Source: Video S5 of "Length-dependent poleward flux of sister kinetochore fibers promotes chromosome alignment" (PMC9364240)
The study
The authors combine a physical model with speckle microscopy in human metaphase spindles to measure the poleward movement of individual kinetochore microtubules and bridging microtubules (those passing between sister kinetochores), in untreated cells and after siRNA depletion of spindle proteins.

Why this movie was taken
It shows a live RPE1 cell treated with NuMA siRNA. NuMA was chosen as a candidate crosslinker between parallel bridging and kinetochore microtubules. Red: CENP-A-GFP (kinetochores) and centrin1-GFP (centrioles, marking the spindle poles), both in the same colour. Gray: SiR-tubulin at 1 nM, a dose low enough to give separate speckles on microtubules. Single panel, one confocal plane; the paper states imaging every 5 or 10 s, without saying which applies here. Printed clock runs from 0 to 360 s. Scale bar 2 µm. The movie was identified from file order and the cited text; no treatment label is visible in the two frames seen.

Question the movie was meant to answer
When NuMA is depleted, how do tubulin speckles on kinetochore and bridging microtubules move relative to the spindle poles?

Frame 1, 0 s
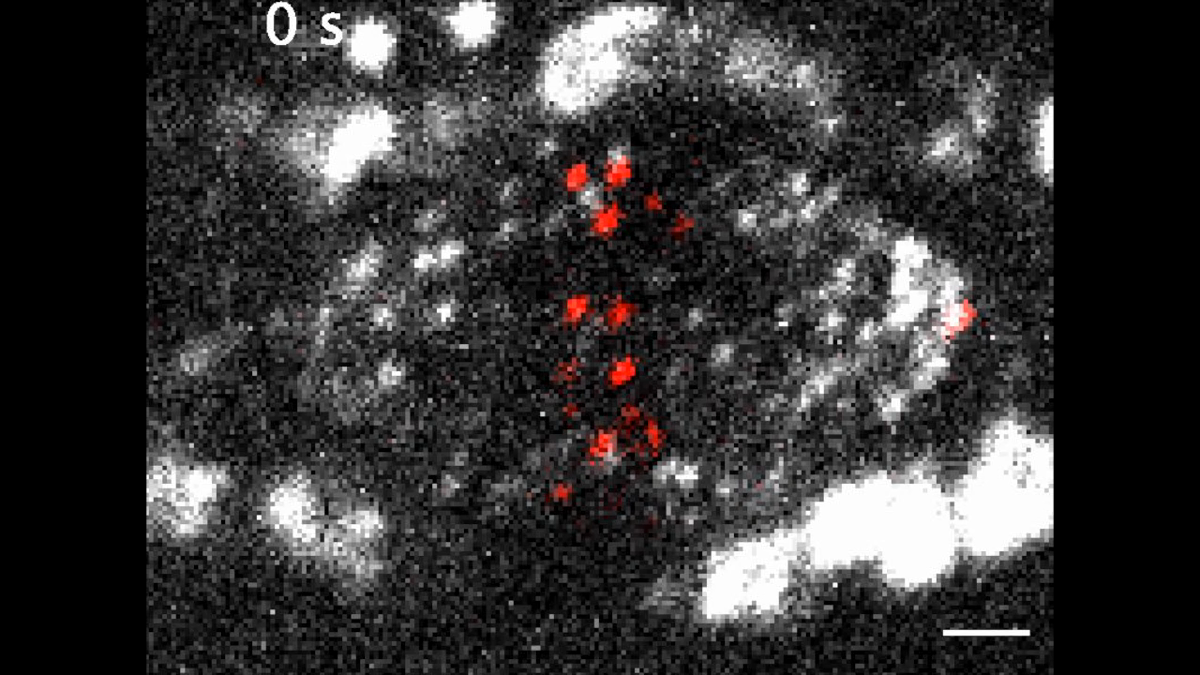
This RPE1 cell holds its chromosomes at the middle of a metaphase-like spindle. CENP-A marks kinetochores in a band across the spindle equator, and some spots lie side by side about 1 µm apart, as expected for sister kinetochores under tension. A centrin1 signal marks one pole, about 8 µm from this band; the opposite centriole is not evident, probably because it lies outside this confocal plane.

Kinetochore microtubules normally run from each kinetochore toward a pole, while bridging microtubules pass between sisters and overlap antiparallel with those from the other half. Motors slide the overlap apart, and crosslinkers can pass that poleward movement to the kinetochore fibers, whose microtubules add tubulin at the kinetochore and lose it near the pole. NuMA also focuses minus ends with dynein, so its depletion could alter both coupling and pole structure.

Sparse SiR-tubulin resolves as separate speckles in both halves, densest near the marked pole, so each can serve as a fiducial on the lattice. The large bright bodies outside the spindle are probably dye accumulations in vesicles. One frame gives no speckle velocity, nor can it show how well NuMA was depleted. The test is whether kinetochore-fiber speckles move poleward as fast as bridging ones.

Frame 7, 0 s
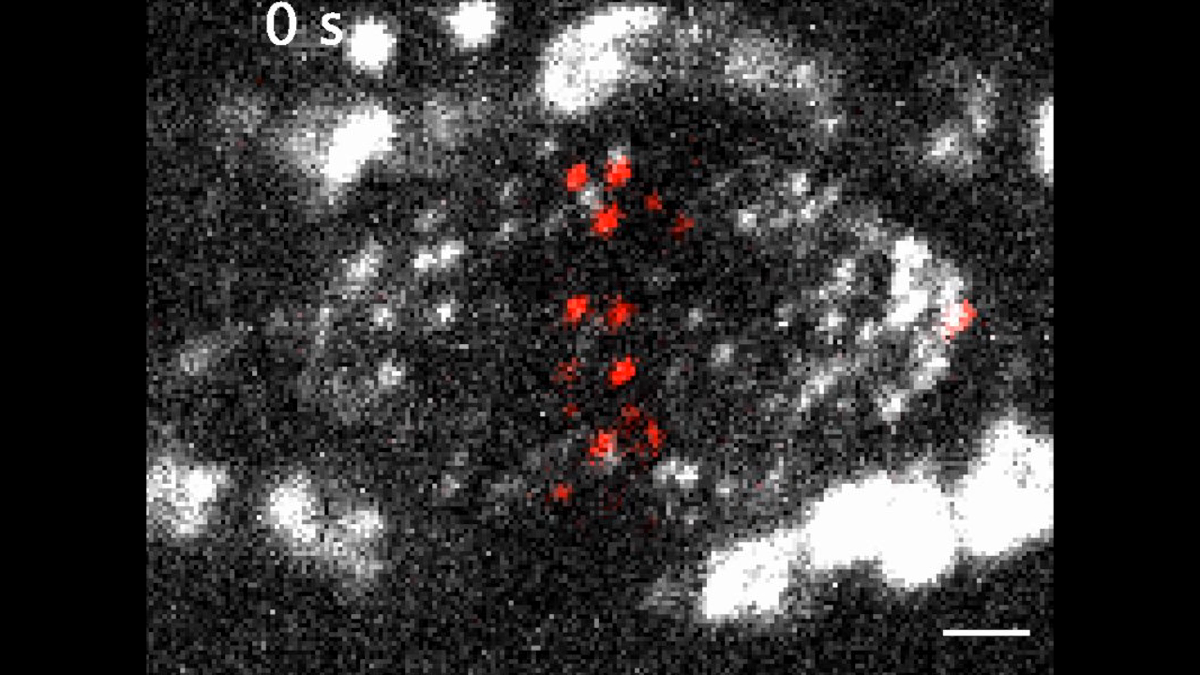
The spindle has not advanced: the clock still reads 0 s, and the CENP-A spots, the centrin1-marked pole and every tubulin speckle keep the same positions and even the same noise pattern. This is one recorded moment held on display, so the stillness says nothing about whether NuMA depletion slows flux.

The held moment does show where the two microtubule classes might be told apart. A tubulin speckle lies among the closely grouped kinetochores at one edge of the plate. If it sits between true sisters, it could be on a bridging microtubule, although one plane cannot establish the pairing. Speckles farther poleward are ambiguous, since bridging microtubules also extend past the kinetochores alongside the kinetochore fibers. Their class has to be inferred from where each speckle first appears relative to a kinetochore and from its path afterward.

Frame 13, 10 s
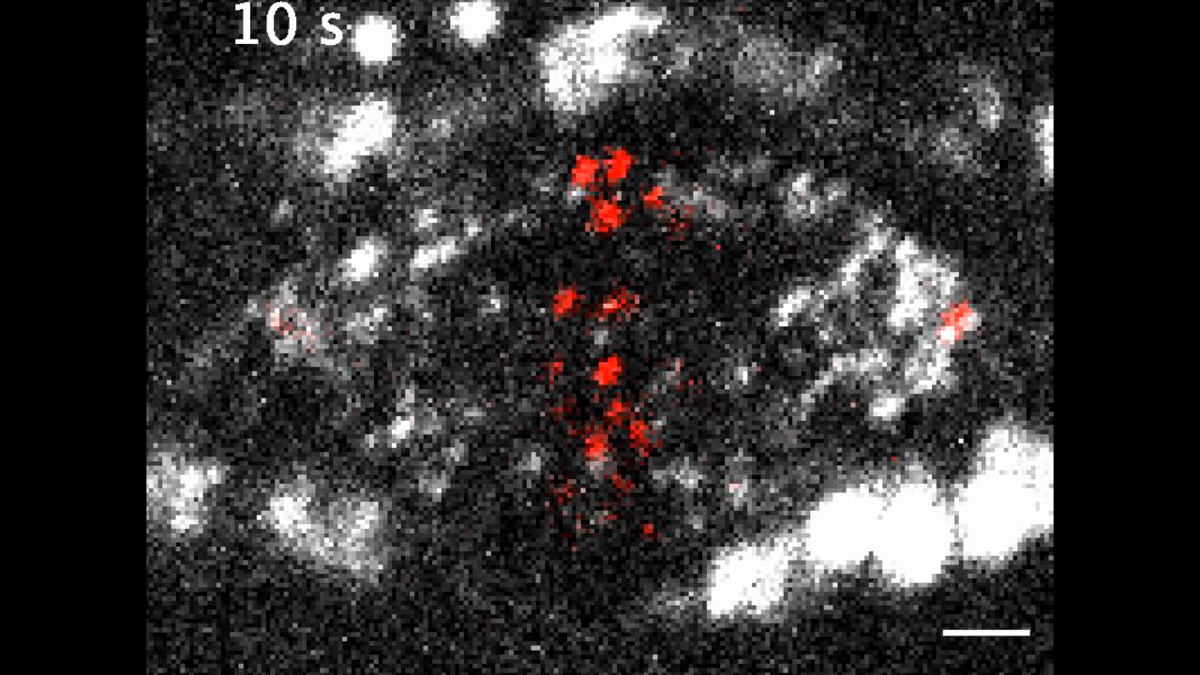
The spindle stays bipolar with its plate in place, and the second pole now comes into view as a faint centrin1 signal about 15 µm from the first. That supports the earlier guess that this centriole lay out of plane; the spindle probably tilted or the focus shifted slightly.

Kinetochores shift by a few tenths of a micrometre. One likely sister pair near the plate's middle separates from about 1.0 to 1.25 µm, while a pair at the plate edge draws closer. Such opposing changes fit sister breathing, though out-of-plane movement could contribute.

The tubulin speckle beside the edge kinetochores appears about 0.25 µm nearer the newly seen pole, while the adjacent kinetochore moves the other way. If it is the same speckle, it is a bridging candidate still moving poleward after NuMA siRNA, but one step is close to the positional uncertainty. Many other speckles appear or vanish, through turnover or the plane change, so kinetochore-fiber flux cannot yet be compared.

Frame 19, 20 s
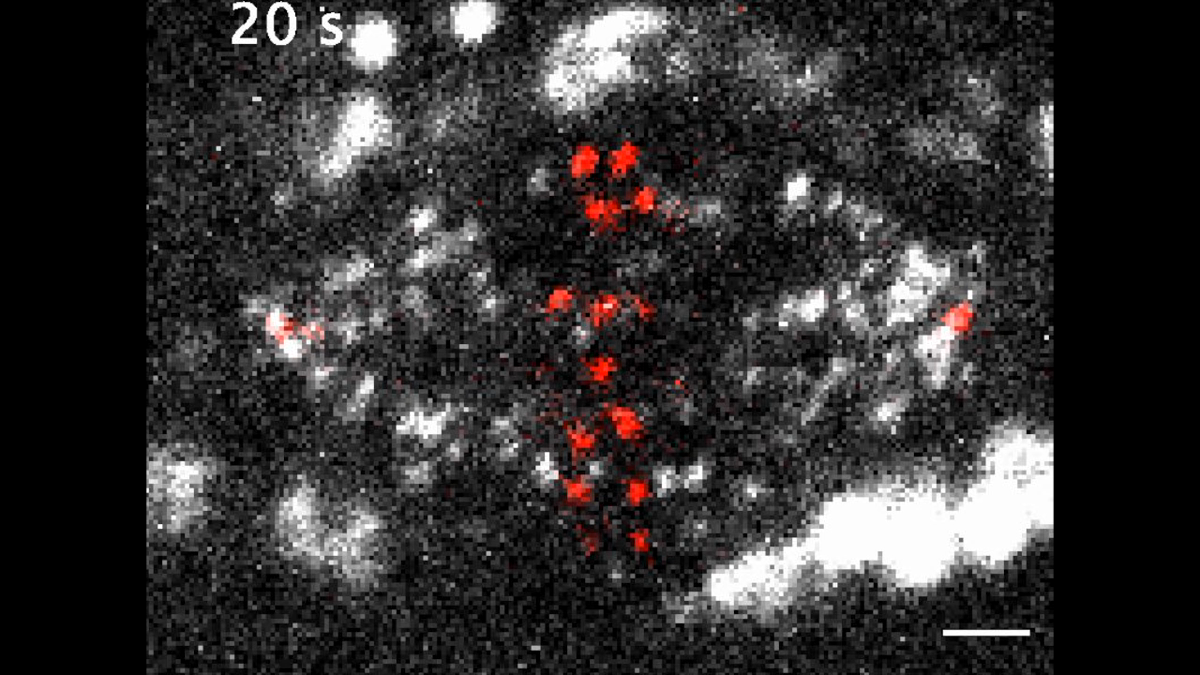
The bipolar spindle keeps its plate, and the plane now cuts it more fully. Centrin1 at the formerly faint pole sharpens into two spots, possibly its centriole pair, with the poles still about 15.5 µm apart. Two likely sister pairs at one end of the plate also resolve, about 1.2 to 1.4 µm apart, so these sisters are probably under tension despite NuMA siRNA. The middle pair narrows from about 1.25 to 1.0 µm, which fits breathing, although a change of plane could contribute.

The earlier bridging candidate is now uncertain: the nearest matching speckle lies about 0.8 µm farther poleward, too large a step for typical flux of about 2 µm/min, so it may be another microtubule. A speckle below the middle pair shifts about 0.45 µm toward the fainter pole, but the nearest kinetochore shifts the same way by about 0.3 µm, so part of this may be shared motion. Several speckles farther poleward barely move. New speckles beside and between the newly resolved sisters offer better starting points for comparing both microtubule classes.

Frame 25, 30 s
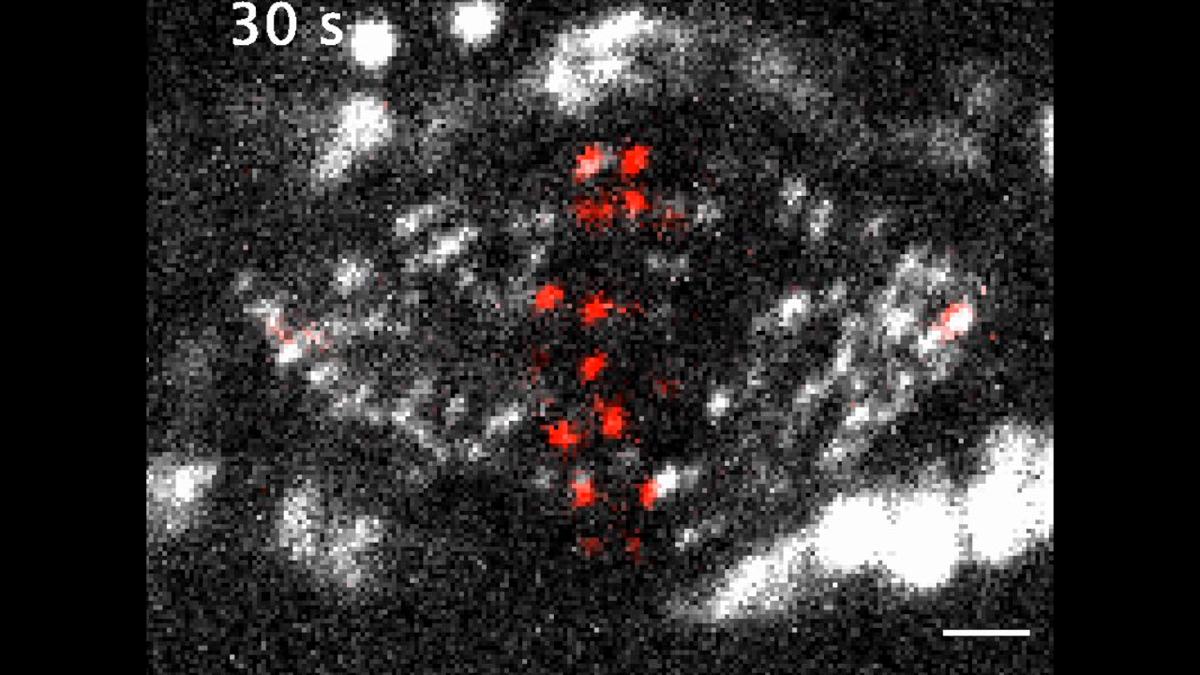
The chromosomes are shifting along the spindle axis semi-independently: several mid-plate kinetochores move about 0.2 to 0.45 µm toward the fainter pole, while kinetochores at both plate ends shift slightly the other way. The brighter pole also shifts about 0.2 µm toward the fainter one, but the opposite movement at the plate ends means that whole-spindle drift does not explain the pattern. Microtubules still appear able to drive small chromosome oscillations after NuMA siRNA. The wider likely pair at the resolved plate end stays stretched, at about 1.4 µm.

This pair gives the clearest speckle comparison. A speckle between its sisters may have moved about 0.3 µm toward the fainter pole, opposite to the nearby kinetochore, so it is a bridging candidate at roughly 2 µm/min. Outside the other sister, the nearest speckle hardly moves while that kinetochore approaches it; if it lies on the kinetochore fiber, the fiber probably shortened at its kinetochore end. Speckle replacement could explain either observation. Elsewhere many speckles appear or vanish, through turnover or focus change, so these single-step matches do not establish a flux difference.

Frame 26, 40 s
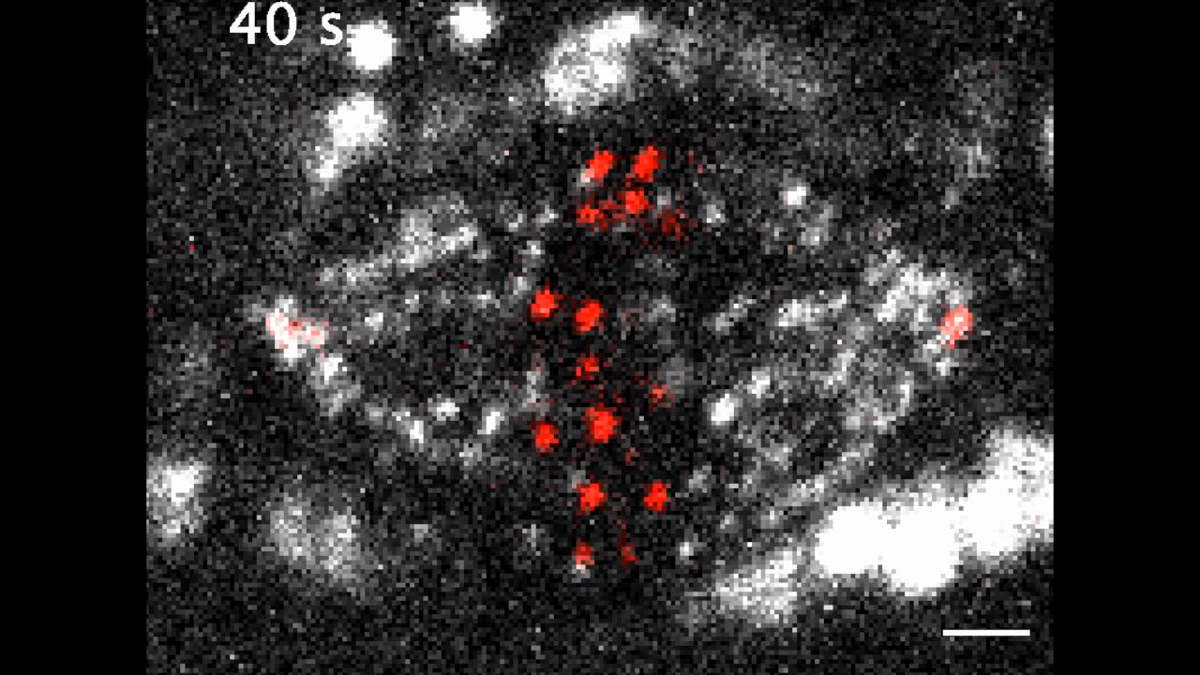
The sister pairs keep moving as units in opposite directions: the pairs at both ends of the plate that moved away from the fainter pole shift about 0.2 µm farther that way, while mid-plate pairs continue 0.15 to 0.4 µm toward it. The wider resolved pair keeps its 1.5 µm spacing, so its sisters travel together, as when one kinetochore fiber shortens while the other lengthens.

The bridging candidate at this pair is now faint. If it is the same speckle, it barely advances yet ends up poleward of its kinetochore, which moved the opposite way. The bright speckle outside the other sister is gone, through turnover or focus change, so the proposed fiber shortening there cannot be followed.

Toward the fainter pole, a speckle below mid-plate moves about 0.3 µm poleward, but the nearest kinetochore moves about 0.4 µm, so flux and chromosome movement remain mixed. In the other half, a bright isolated speckle shifts mostly sideways with little poleward progress. Speckle motion is thus uneven, and no class difference is established.

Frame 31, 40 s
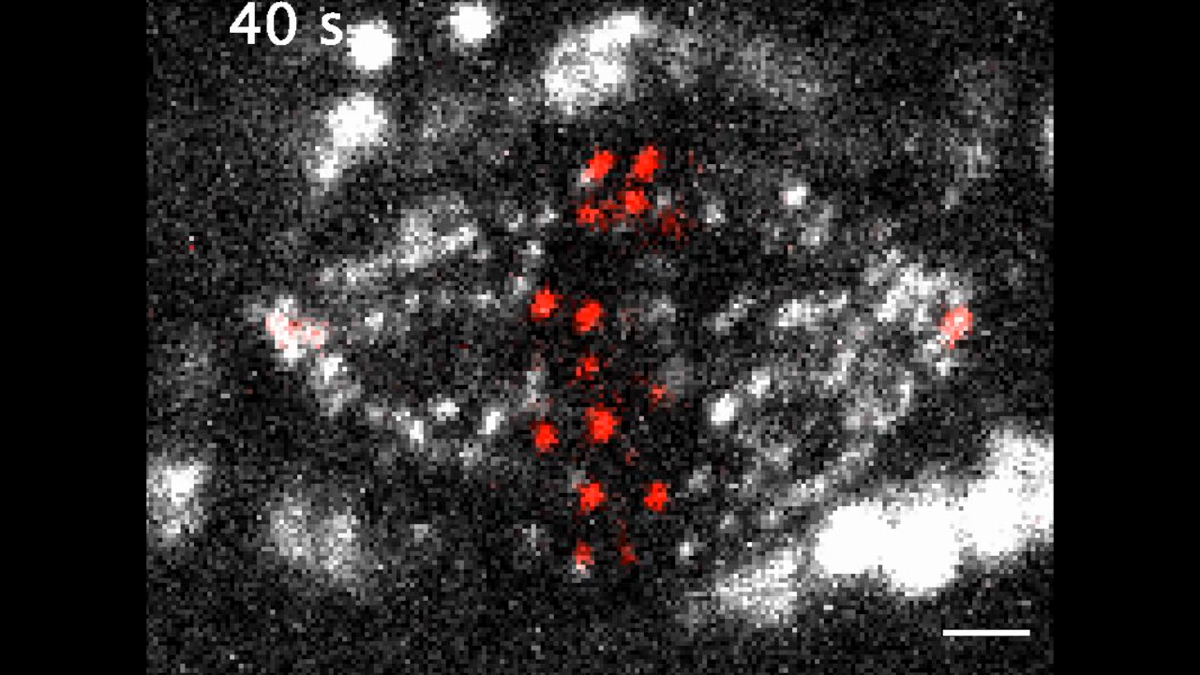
The spindle has not advanced: the clock still reads 40 s, and the kinetochores, both poles and every tubulin speckle keep the same positions and noise. This is one recorded moment held on display, so it adds no flux measurement and does not mean that speckles have stalled.

The held moment does show how unevenly the chromosomes are centred. The likely sister pairs at the plate ends lie close to the midpoint between the centrin1 signals, while two mid-plate pairs sit about 1.3 µm toward the fainter pole. If those pairs are correctly matched, their sister kinetochore fibers must differ in length. Poleward flux could help re-centre them if the longer fiber were pulled faster, for instance through more coupling to its bridging microtubules, but that remains a hypothesis here. One snapshot cannot separate a NuMA effect from ordinary oscillation. The next test is whether these pairs return toward the midpoint.

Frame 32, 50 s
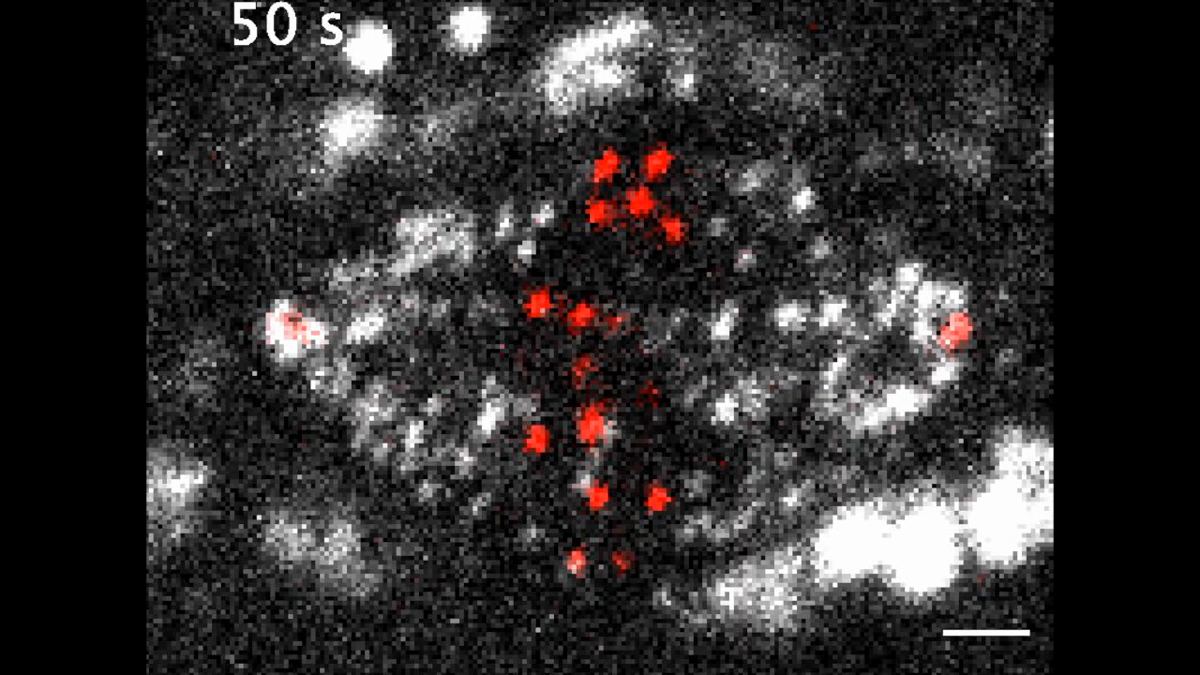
The mid-plate chromosomes move farther off-centre: both likely pairs shift 0.15 to 0.2 µm toward the fainter pole and now lie about 1.5 µm from the spindle midpoint. Kinetochores at the far plate end move 0.2 to 0.3 µm the other way, so forces on individual sister pairs remain uncoordinated. If flux re-centres these mid-plate pairs, it has not yet prevailed. The widest pair narrows from about 1.5 to 1.4 µm, possibly a slight relaxation of tension.

Speckle progress is uneven. In the half nearer the brighter pole, one isolated speckle may move about 0.17 µm poleward, roughly 1 µm/min, while the bright speckle near mid-spindle barely moves. These could differ in microtubule class, but neither can be assigned from its path. New speckles just poleward of two kinetochores are kinetochore-fiber candidates. Tubulin near the brighter pole now surrounds a dim interior; poorer focusing after NuMA loss is possible, but so is a changed optical section.

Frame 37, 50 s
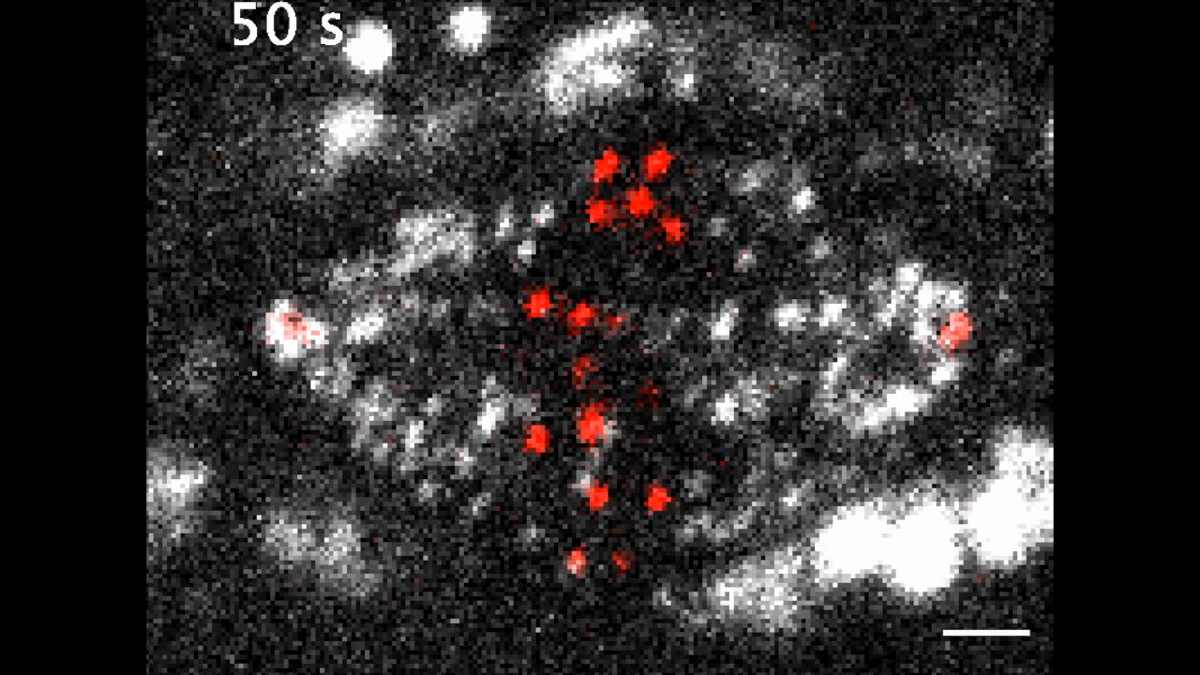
The spindle has not advanced: the clock still reads 50 s, and the kinetochores, both poles and every tubulin speckle keep the same positions and noise. This is one recorded moment held on display, so it cannot show whether the off-centre mid-plate chromosomes have stalled or begun to return.

The two kinetochore-fiber candidates can be placed more closely. One speckle touches the pole-facing side of a sister in the widest pair. The other lies about 0.5 µm from the lower mid-plate kinetochore, on the side facing the brighter pole; if that pair is correctly matched, this is outside the sisters. Newly added tubulin at a kinetochore should first appear in such places, but a bridging microtubule running alongside could also carry either speckle. The useful test is whether each speckle separates from its kinetochore, which would indicate plus-end growth of the fiber, or simply travels with it.

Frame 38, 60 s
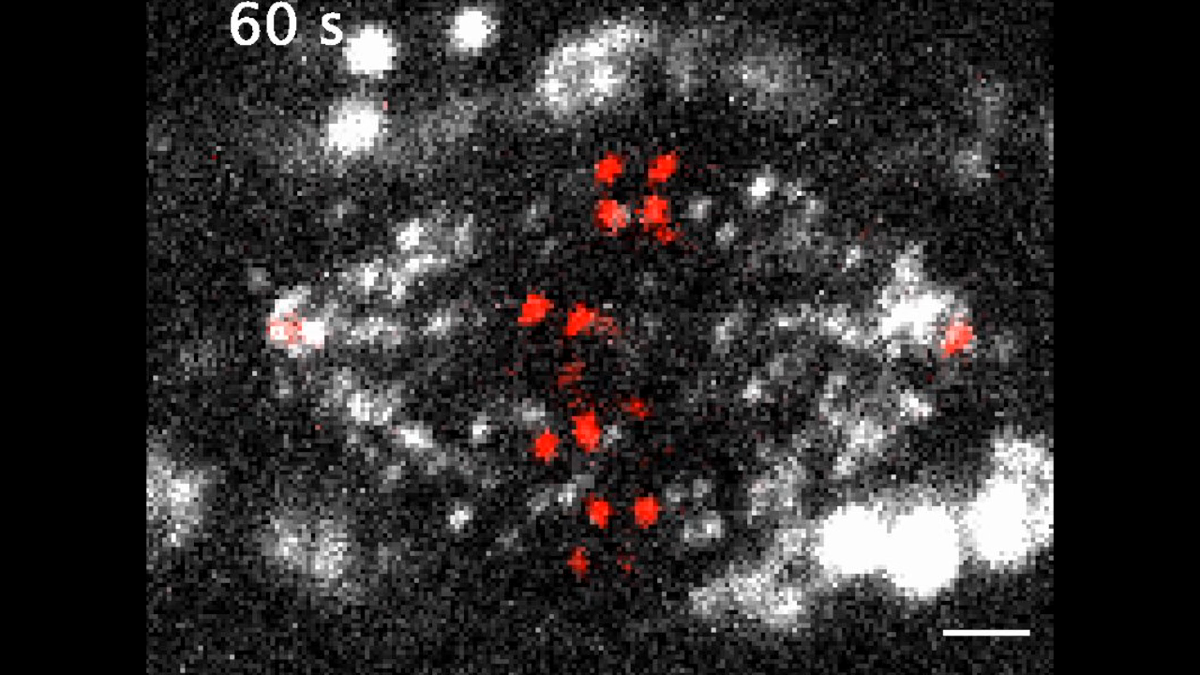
The off-centre drift of the mid-plate chromosomes pauses: both likely pairs stay about 1.4 to 1.65 µm from the spindle midpoint. The lower pair narrows from about 1.3 to 1.0 µm as its leading sister moves back toward the equator, and the widest pair narrows from 1.4 to 1.1 µm. Tension probably relaxes there, although sister tilt could contribute. One pair at the far plate end still moves about 0.3 µm the other way.

Both kinetochore-fiber candidates may separate from their kinetochores. At the widest pair, the speckle of matching brightness lies about 0.4 µm nearer the fainter pole while its kinetochore barely shifts, as expected for plus-end growth and flux near 2 µm/min. A dimmer speckle remains within 0.1 µm of the original site, however, so the first speckle may instead have faded in place beside a new one. At the lower mid-plate pair, the gap grows by about 0.2 µm, mainly because the kinetochore retreats. Neither match excludes a bridging microtubule or speckle replacement.

The dim interior near the brighter pole has filled, weakening the earlier suggestion of poor focusing and favouring a changed optical section.

